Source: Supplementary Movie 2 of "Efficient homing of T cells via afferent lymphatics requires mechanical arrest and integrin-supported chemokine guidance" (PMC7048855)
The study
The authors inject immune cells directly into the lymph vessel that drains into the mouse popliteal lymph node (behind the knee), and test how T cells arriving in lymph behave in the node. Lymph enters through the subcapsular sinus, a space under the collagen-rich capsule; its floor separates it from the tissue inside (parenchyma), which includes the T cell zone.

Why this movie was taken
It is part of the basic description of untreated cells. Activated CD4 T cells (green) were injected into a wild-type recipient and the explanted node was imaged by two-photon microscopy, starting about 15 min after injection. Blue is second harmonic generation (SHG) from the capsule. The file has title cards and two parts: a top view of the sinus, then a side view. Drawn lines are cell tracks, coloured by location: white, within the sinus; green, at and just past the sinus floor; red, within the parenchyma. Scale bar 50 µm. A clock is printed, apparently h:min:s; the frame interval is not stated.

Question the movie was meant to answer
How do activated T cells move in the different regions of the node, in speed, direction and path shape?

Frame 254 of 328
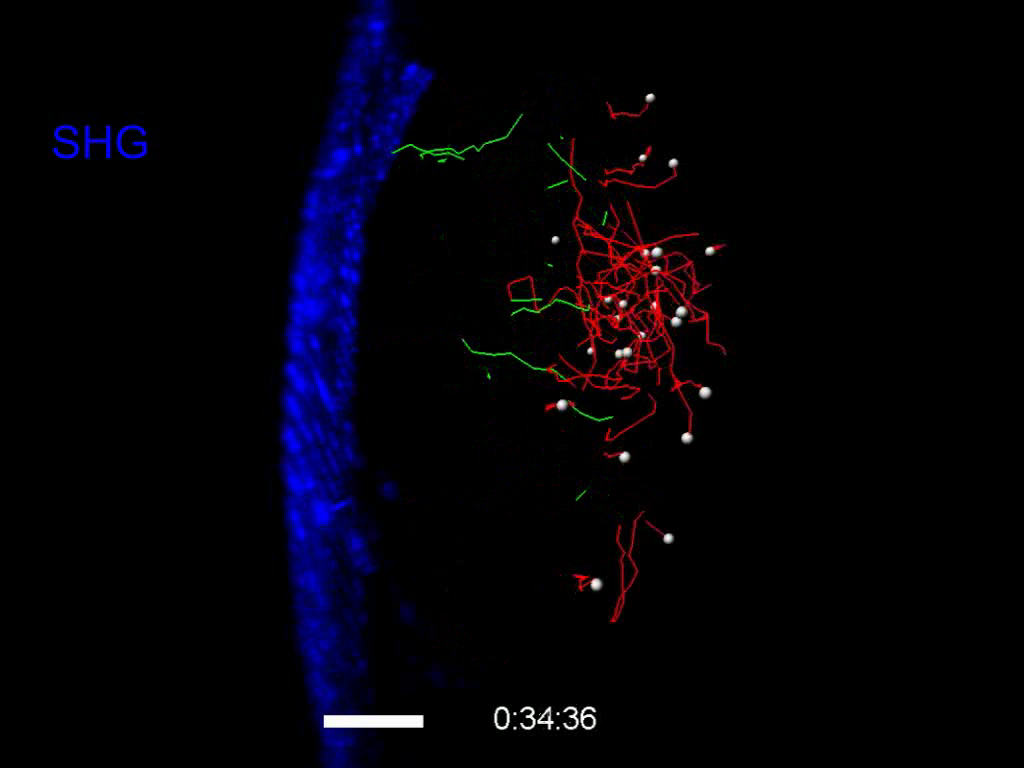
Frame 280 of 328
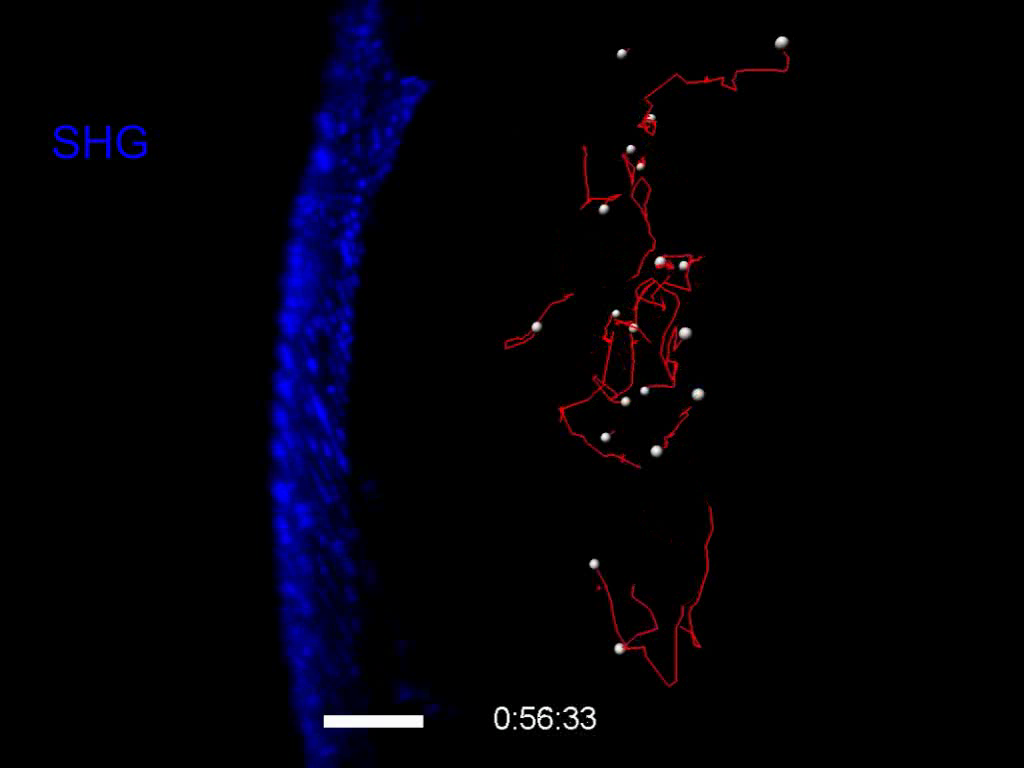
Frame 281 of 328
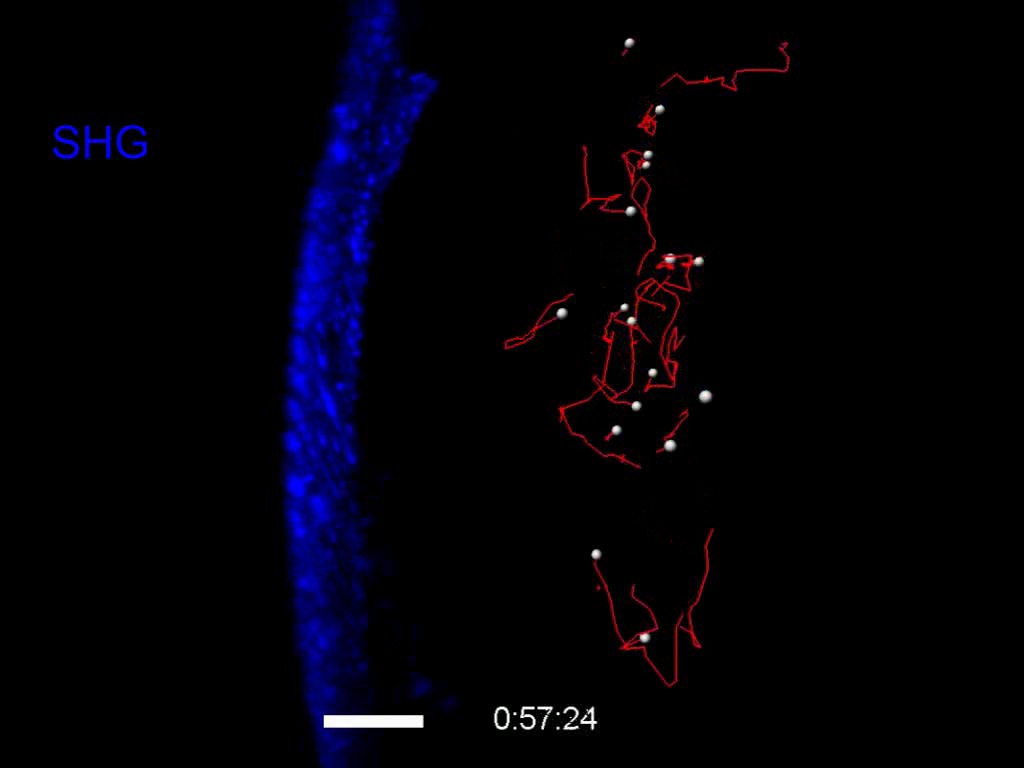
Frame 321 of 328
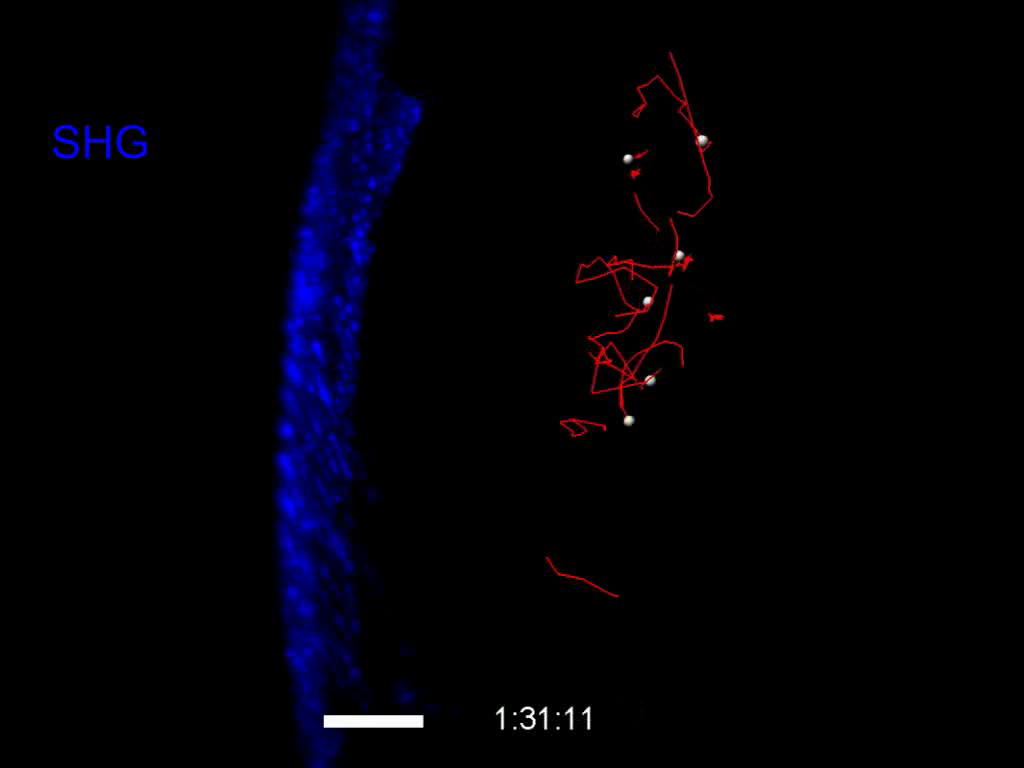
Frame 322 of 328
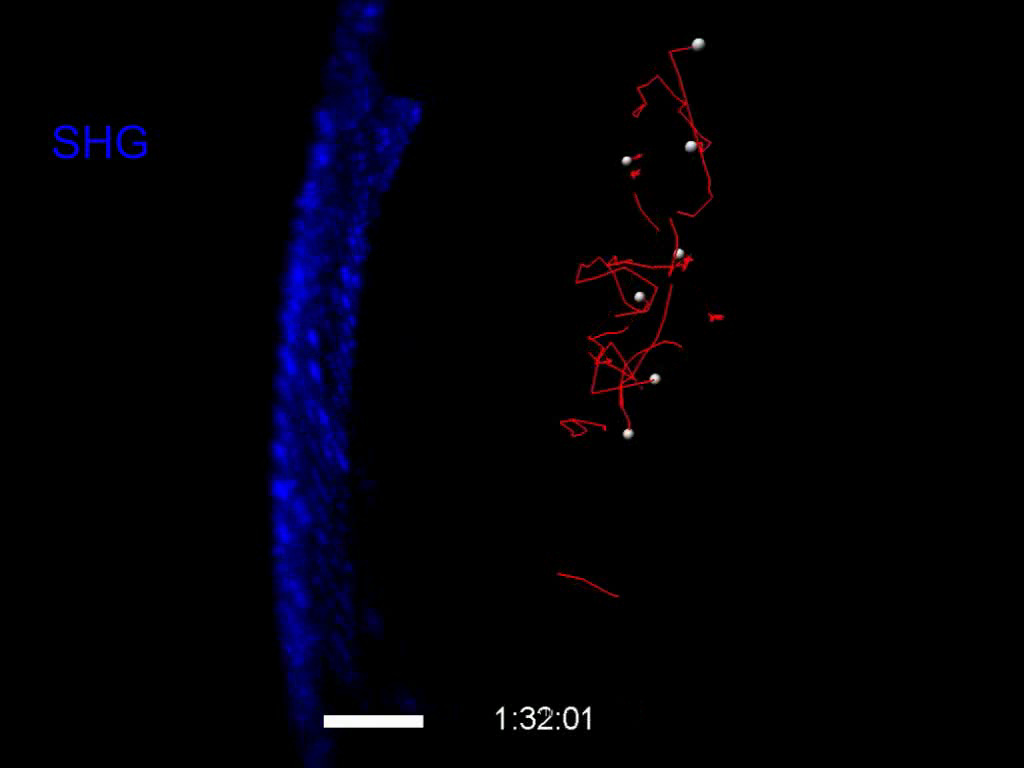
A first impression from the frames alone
T cells settle in a shallow band at one depth and do not spread further inward for about an hour. Seen: after the inward advance, the tracked cells stay centred near 140 µm for about 60 min while fanning out along the capsule, and the band hardly broadens inward. Inference: an unbounded random walk should also widen in depth, so a preferred layer is possible, such as the border of the T cell zone, a dendritic-cell-rich strip or the point where the guidance cue flattens. The main rival is trivial: the imaged stack may end just below the band. Then cells going deeper are lost and the survivors hold the mean depth steady. Tracked cells fall to about six, which fits such a loss.

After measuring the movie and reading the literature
Tracked T cells stay in one depth band
In one movie of one lymph node, the tracked T cells moved inward and then stayed for over an hour mostly 105-175 µm under the capsule, rarely being seen further out, but the movie cannot show whether the inner edge of this band is real or only the limit of what was imaged and tracked.

Two tests that the layer idea needs cannot be run: the stack depth is not given, and no raw cell channel or zone label is shown. What follows concerns the tracked cells of one movie of one node.

Among them the band is real. Mean depth climbs from about 39 to 136 µm in 25 min, then holds at 136-144 µm for 72 min, while SD stays near 20 µm and later falls to about 15. Of 1,238 later positions, 96 lie under 110 µm. Cells keep moving: steps are nearly equal in depth and along the capsule over one frame, while over 10-15 min the ratio of squared displacements is near 0.5. With 24 tracks at 15 min its interval reaches 1, so this test alone does not prove confinement.

The main rival was that deep cells leave the stack. That cannot work alone. Simulated walks with the measured steps and a deep loss at 175-215 µm leave survivors at 105-129 µm with SD 38-45 µm. The movie shows neither shift, and the joint probability is 0.004 or less. Something keeps cells from returning outward, unless the authors' tracking left returning cells out; curated spheres make that possible.

An ordinary cause is at hand, though untested here. At 90 min the paper's sections show cells just inside the B cell follicles, in what the text calls the outer paracortical T cell zone. Cells without CCR7 or treated with PTX stay shallow, and the CCL21 gradient rises toward the T area. T cells that reach the T zone tend to stay there.

The deep edge remains open. A shallow border without any deep limit fits poorly (joint 0.02-0.04). Loss near 190 µm fits, and a reflecting deep wall fits mean and SD somewhat better. Track ends do not pile up deep (7 of 51 beyond 160 µm, against 45% predicted), which speaks against a sharp stack end, although broken links dilute the count. For loss, the deepest bin has the highest late hazard, on 3 ends. The study's sections hold many cells past 190 µm, with wild-type medians of 130-230 µm. A general layer ending at 190 µm is thus unlikely; a local or transient one is not excluded.

Fig. 4a already draws the band without analysing it. New is only the measurement that, in the tracked set, the 'seemingly 3D random walk' does not spread in depth. None of the opened movies can repeat it. Raw stacks with stated depth, or the same view with zone labels, would settle the deep edge.

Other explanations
1. Stack end ALONE (under 5%, if the tracks are a fair sample). Deep loss at 175-215 µm with an open shallow side gives survivors at 105-129 µm with SD 38-45 µm; observed about 140 and 14-20 µm.
2. Deep stack end or signal loss PLUS a real shallow border (about 55%). Wall at 112 µm with loss at 190 µm fits mean and SD (joint 0.14-0.24; loss at 175 µm 0.04-0.07, at 215 µm 0.07-0.12) and the return of cells from beyond 160 µm over 15 min (-12.1 predicted, -10.4 observed). The 112 µm wall was chosen from these data, so this is a consistency check. For: stack depth is not stated; sections reach 400-500 µm, wild-type medians about 130-230 µm; late on, the deepest bin has the highest hazard (0.12, 3 ends in 25). Against: a hard limit predicts 45-48% of ends beyond 160 µm; observed 7 of 51 (14%; 19% of positions), and 6 of 32 late (18% of positions). There are 31 track starts in the same window, so many ends are broken links: moderate evidence only.
3. True two-sided layer: cortical ridge, dendritic cell strip or flat cue (about 20%). A reflecting wall at 175 µm fits mean and SD best (joint 0.33-0.42), and predicts 21% of ends beyond 160 µm; a restoring pull predicts 14%. Against: the restoring pull predicts too strong a return from the deep side (-19.7 against -10.4; reflecting wall -14.0); broad depths in sections; no label.
4. Track selection makes both edges (about 20%): tracking automatic with manual corrections, no raw cells in the side view. Cannot be tested here.
5. Drift: rejected.

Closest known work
PMC7048855 (source, opened in passages) is the nearest: same band drawn in Fig. 4a and outer-paracortex position at 90 min. Left as new: persistence over 72 min among tracked cells, non-broadening in depth, and the simulation test of the stack-end rival. PMC5602158 (opened, passages): model of CCL21/CCL19 gradients in interfollicular regions and at the follicle-T zone border, citing measured CCL21 rising toward the T area; the likely cue, but no lymph-derived T cells or depth bands. PMC4865483 (opened, passages): review of non-directional T cell migration in the paracortex; no depth band in the passages read. PMC3447002 (abstract only): simulated T cell walk in the paracortex. PMC8231499 (abstract only): lymph-injected neutrophils remain mainly in the sinuses. That T cells keep to the T zone is established knowledge; a direct paper was not found in the searches.

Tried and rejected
Looked for a visible stack edge at 12-25x gain: the cell channel is not displayed, only compression noise. Tested whether the deep edge is a flat plane or follows the capsule: no clear answer. Sphere size as view-axis coordinate, to find side losses: end and overall sizes overlap, inconclusive. Raw linking had too many breaks (231 tracks), so gaps were closed (140) and starts were counted beside ends. Section images were judged by eye, not counted cell by cell. Not possible here: deeper imaging, raw stacks, zone labels.

